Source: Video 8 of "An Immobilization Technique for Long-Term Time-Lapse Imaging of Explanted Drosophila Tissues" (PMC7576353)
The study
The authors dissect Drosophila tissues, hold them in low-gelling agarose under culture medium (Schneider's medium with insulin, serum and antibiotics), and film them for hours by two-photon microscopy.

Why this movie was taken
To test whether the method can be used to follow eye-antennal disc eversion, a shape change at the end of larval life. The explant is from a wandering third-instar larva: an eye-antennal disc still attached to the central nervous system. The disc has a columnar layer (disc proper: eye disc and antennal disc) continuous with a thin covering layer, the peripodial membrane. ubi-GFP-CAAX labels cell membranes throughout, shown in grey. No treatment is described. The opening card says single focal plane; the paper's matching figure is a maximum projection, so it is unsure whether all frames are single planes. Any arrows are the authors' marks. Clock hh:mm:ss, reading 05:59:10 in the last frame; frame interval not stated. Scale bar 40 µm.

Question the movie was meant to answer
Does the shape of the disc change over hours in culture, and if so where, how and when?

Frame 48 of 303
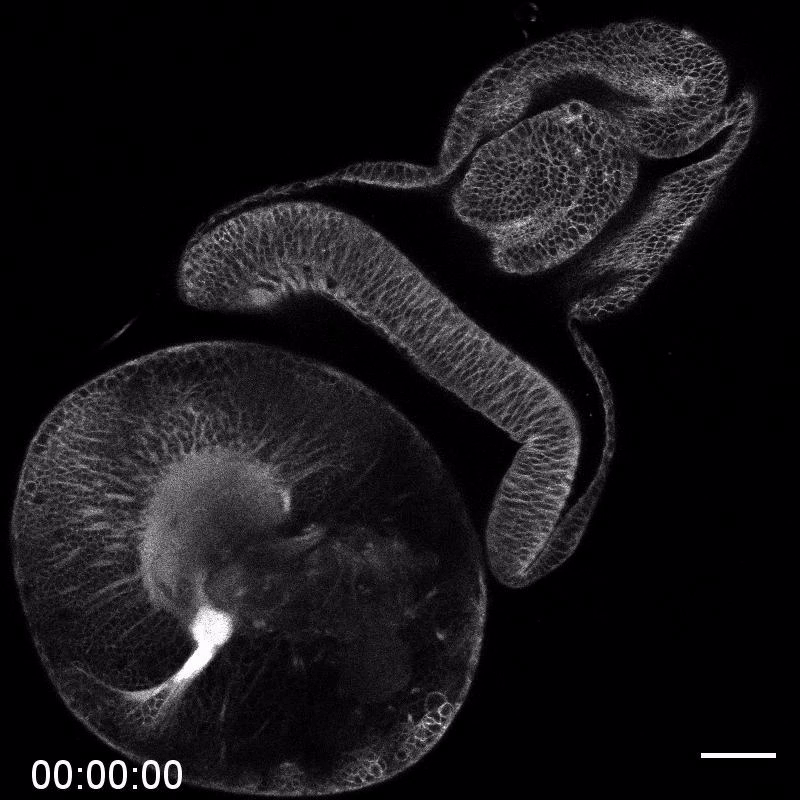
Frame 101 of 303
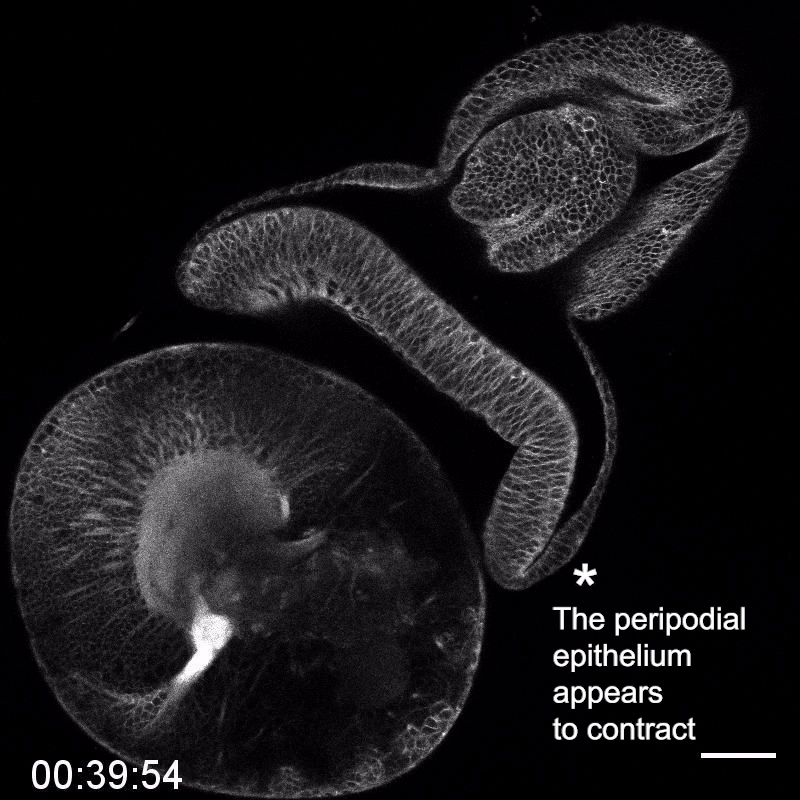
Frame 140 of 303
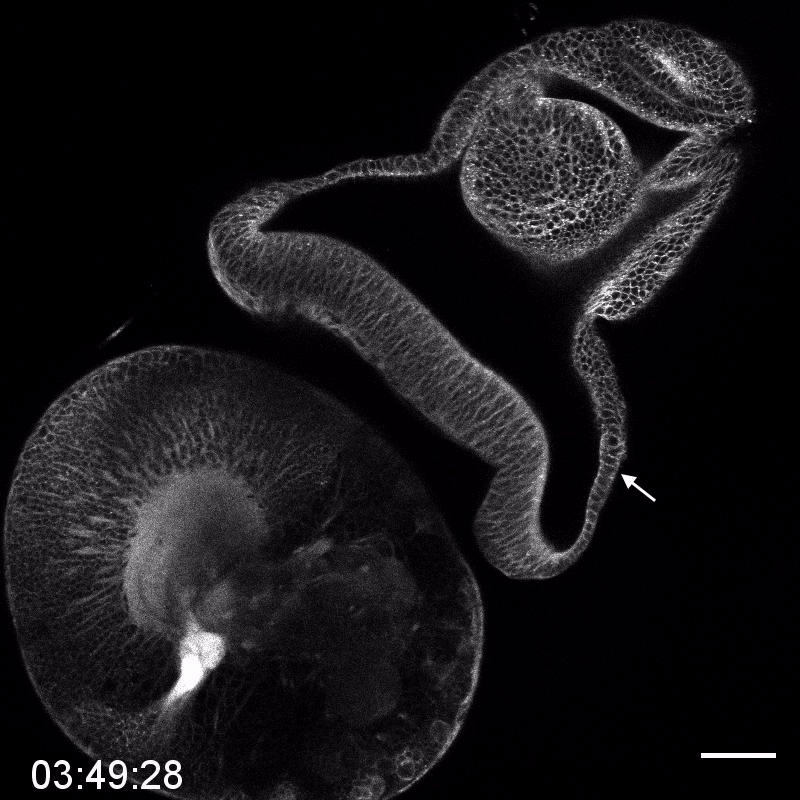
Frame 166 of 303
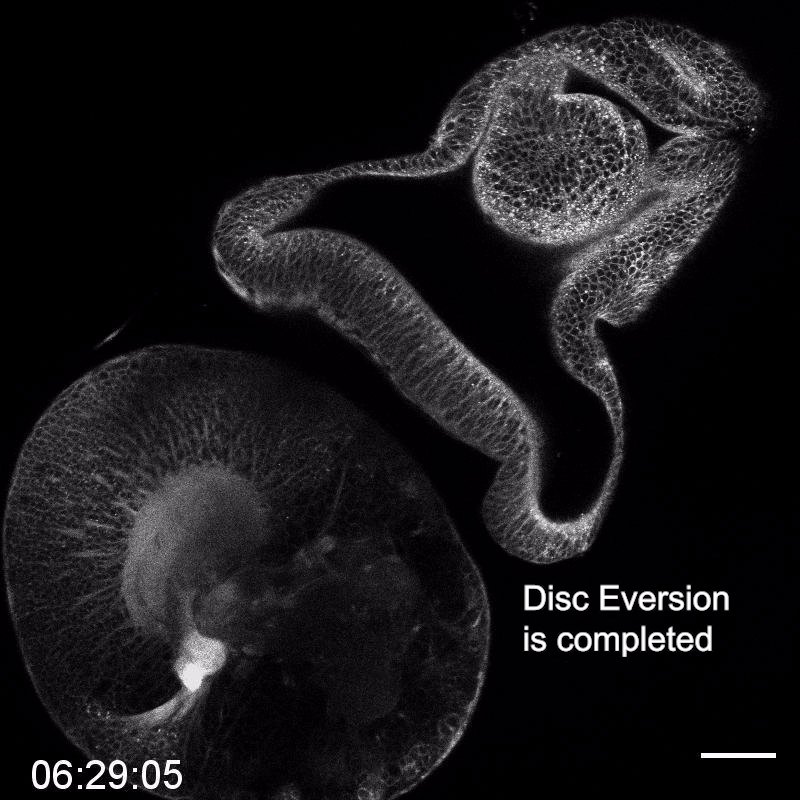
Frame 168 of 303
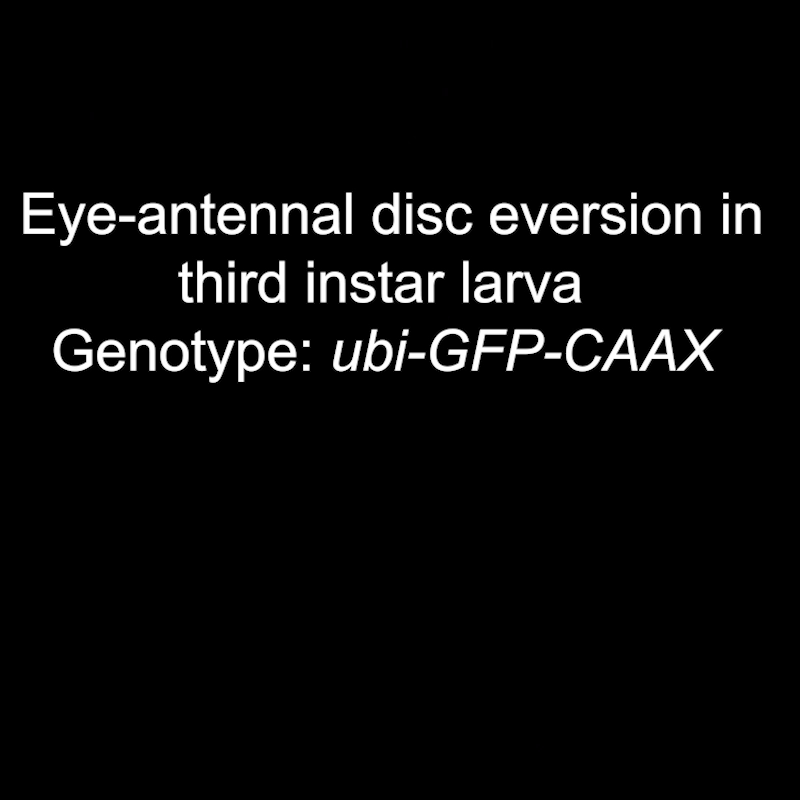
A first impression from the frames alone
Eye-disc margins reverse their bend, so the retina becomes a cup facing the lumen. Seen: at time zero both ends of the columnar band dip toward the brain. By 03:49-04:49 both ends turn the other way, toward the lumen and peripodial sheet. The middle stays almost straight, and a remnant of the old brain-side notch persists on the arrowed side. Known: the apical surface faces the lumen, and the adult retina is convex outward. Inference: the margins move toward an apically concave form, opposite to final eye curvature. The movie may therefore show a pre-eversion cupping step driven from the margins, not eversion itself.

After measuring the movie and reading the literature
Eye-disc rim turns; broad retina stays convex
In one cultured fly eye disc filmed during eversion, the broad future-retina sheet stayed bulged outward throughout, and only a narrow strip at one rim turned concave as the space inside opened.

What cannot be tested comes first. This is one explant in one plane, with no retinal marker and no perturbation, so neither cell movement across the rim nor any force is established.

The eye disc is a flat sac: a tall columnar sheet that will make the retina, closed by a thin peripodial sheet. The first reader saw both ends of the columnar band dip toward the brain and later face the lumen, and proposed that the retina becomes a cup before eversion.

The change in outline is real. The right margin goes from a closed slit to an open U by about four hours, and the left becomes a sharp crease under a thick lip. The middle turns only 5 degrees and the brain rotates by about 1 degree, so in-plane tilt is not the cause.

Measurement narrows the claim. The right shoulder and left half of the traced apical contour are convex in 40 of 40 time points; neither of the two shoulders reverses. A concave stretch appears at one of two ends, on the right, between about 3:20 and 4:10. In the reader's favour, that strip, 21-27 µm long, is about 28 µm thick, so it is columnar-like and not thin peripodial sheet. The right shoulder flattens, by an amount that depends on threshold; flattening on the left is not resolved.

The simplest account is that the rim turns toward the antennal side as the sac opens. Rim tracers move 42-67 µm relative to the mid-band, mostly with small forward-backward error at the larger radius, and a rim-parallel line in the projection advances in three of three lanes by 14-20 µm, mainly before three hours. Its link to the later right-hand U is inferred. Tissue past the left crease thickens from 4 to 25 µm, but rolled columnar tissue and peripodial cells growing tall in place are not distinguished. Photoreceptor-like clusters leave the left end by about two hours and end-region texture is poorly conserved, so a curling disc sliding through a fixed plane contributes and could be the main cause of what one plane shows.

The authors already report peripodial contraction, pulling and anterior curling, and the Figure 4 legend calls the eye disc convex. The supplement holds only the protocol. A mutant in which the retina slides around the margin is the nearest other result opened; a true curvature inversion is published for the wing disc. What is left is a measured version of the source's description. A pre-eversion cup opposite to final eye curvature is not supported.

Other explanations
1. First reader: the retina becomes an apically concave cup as a pre-eversion step, about 8%. For: a 21-27 µm, 28 µm thick strip at the right end ends concave. Against: 0 of 2 shoulders reverse, 40 of 40 time points convex, and 1 of 2 ends has a concave strip. Whether a separate eversion step follows is untested: nothing was filmed later.

2. Section-plane effect, a disc curling in 3D passing through a fixed plane: about 22% as the main cause, and very likely a contributor. For: loss of photoreceptor-like clusters; end-region match to frame 110 falls to 0.1-0.2, and even the brain lobe falls to about 0.3. Against: brain core still 0.64-0.86 up to frame 150, smooth contour change, independent rim change in the projection.

3. Margin or peripodial cells become tall in place, no rolling: about 8%, may coexist. For: 3.8 to 24.9 µm thickening. Against: tracers move 42-67 µm around the rim, weakened by plane change.

4. Rigid drift, rotation or display artefact as whole cause: under 3%. Drift about 26 px, rotation about 1 deg.

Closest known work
Nearest: PMC7576353 (source, passages and Fig. 4 opened): same specimen, anterior curling and peripodial pulling described, not measured. What is left as new is only the measurement: convex shoulders, a concave strip limited to one rim, and its timing.

PMC10084860 (passages opened): weakened peripodial adherens junctions make the larval retina slide around the posterior margin onto the peripodial side; peripodial pulling is one proposed cause. Same: tissue displaced around the margin. Differs: mutant larval phenotype, not normal eversion.

PMC13728232 (passages opened): concave-to-convex inversion of the wing disc with ecdysone. Differs: wing, and a true sign change.

PMC11637009 and PMC6589077 (abstracts in search only): wing pouch eversion; leg peripodial elongation and opening.

PMC5042436, PMC12180983, PMC9836018 (keyword passages): no eye-disc eversion geometry found in the passages read.

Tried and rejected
- My earlier statement that both shoulders flatten by a third is withdrawn for the left end: its traced turning is lower at 0 h (36 deg) than at the end (46), because the slit end moves.
- TV-L1 flow gave nothing; replaced by local flow and checked forward-backward at two radii.
- Automated peak picking on the projection kymograph jumped between lines, and the middle lane followed the wrong one; replaced by constrained tracking, 3 of 3 lanes.
- Raw lumen tips at 0 h rejected as hinge positions.
- Rigid drift or rotation rejected. Video_4 rejected as a replicate.

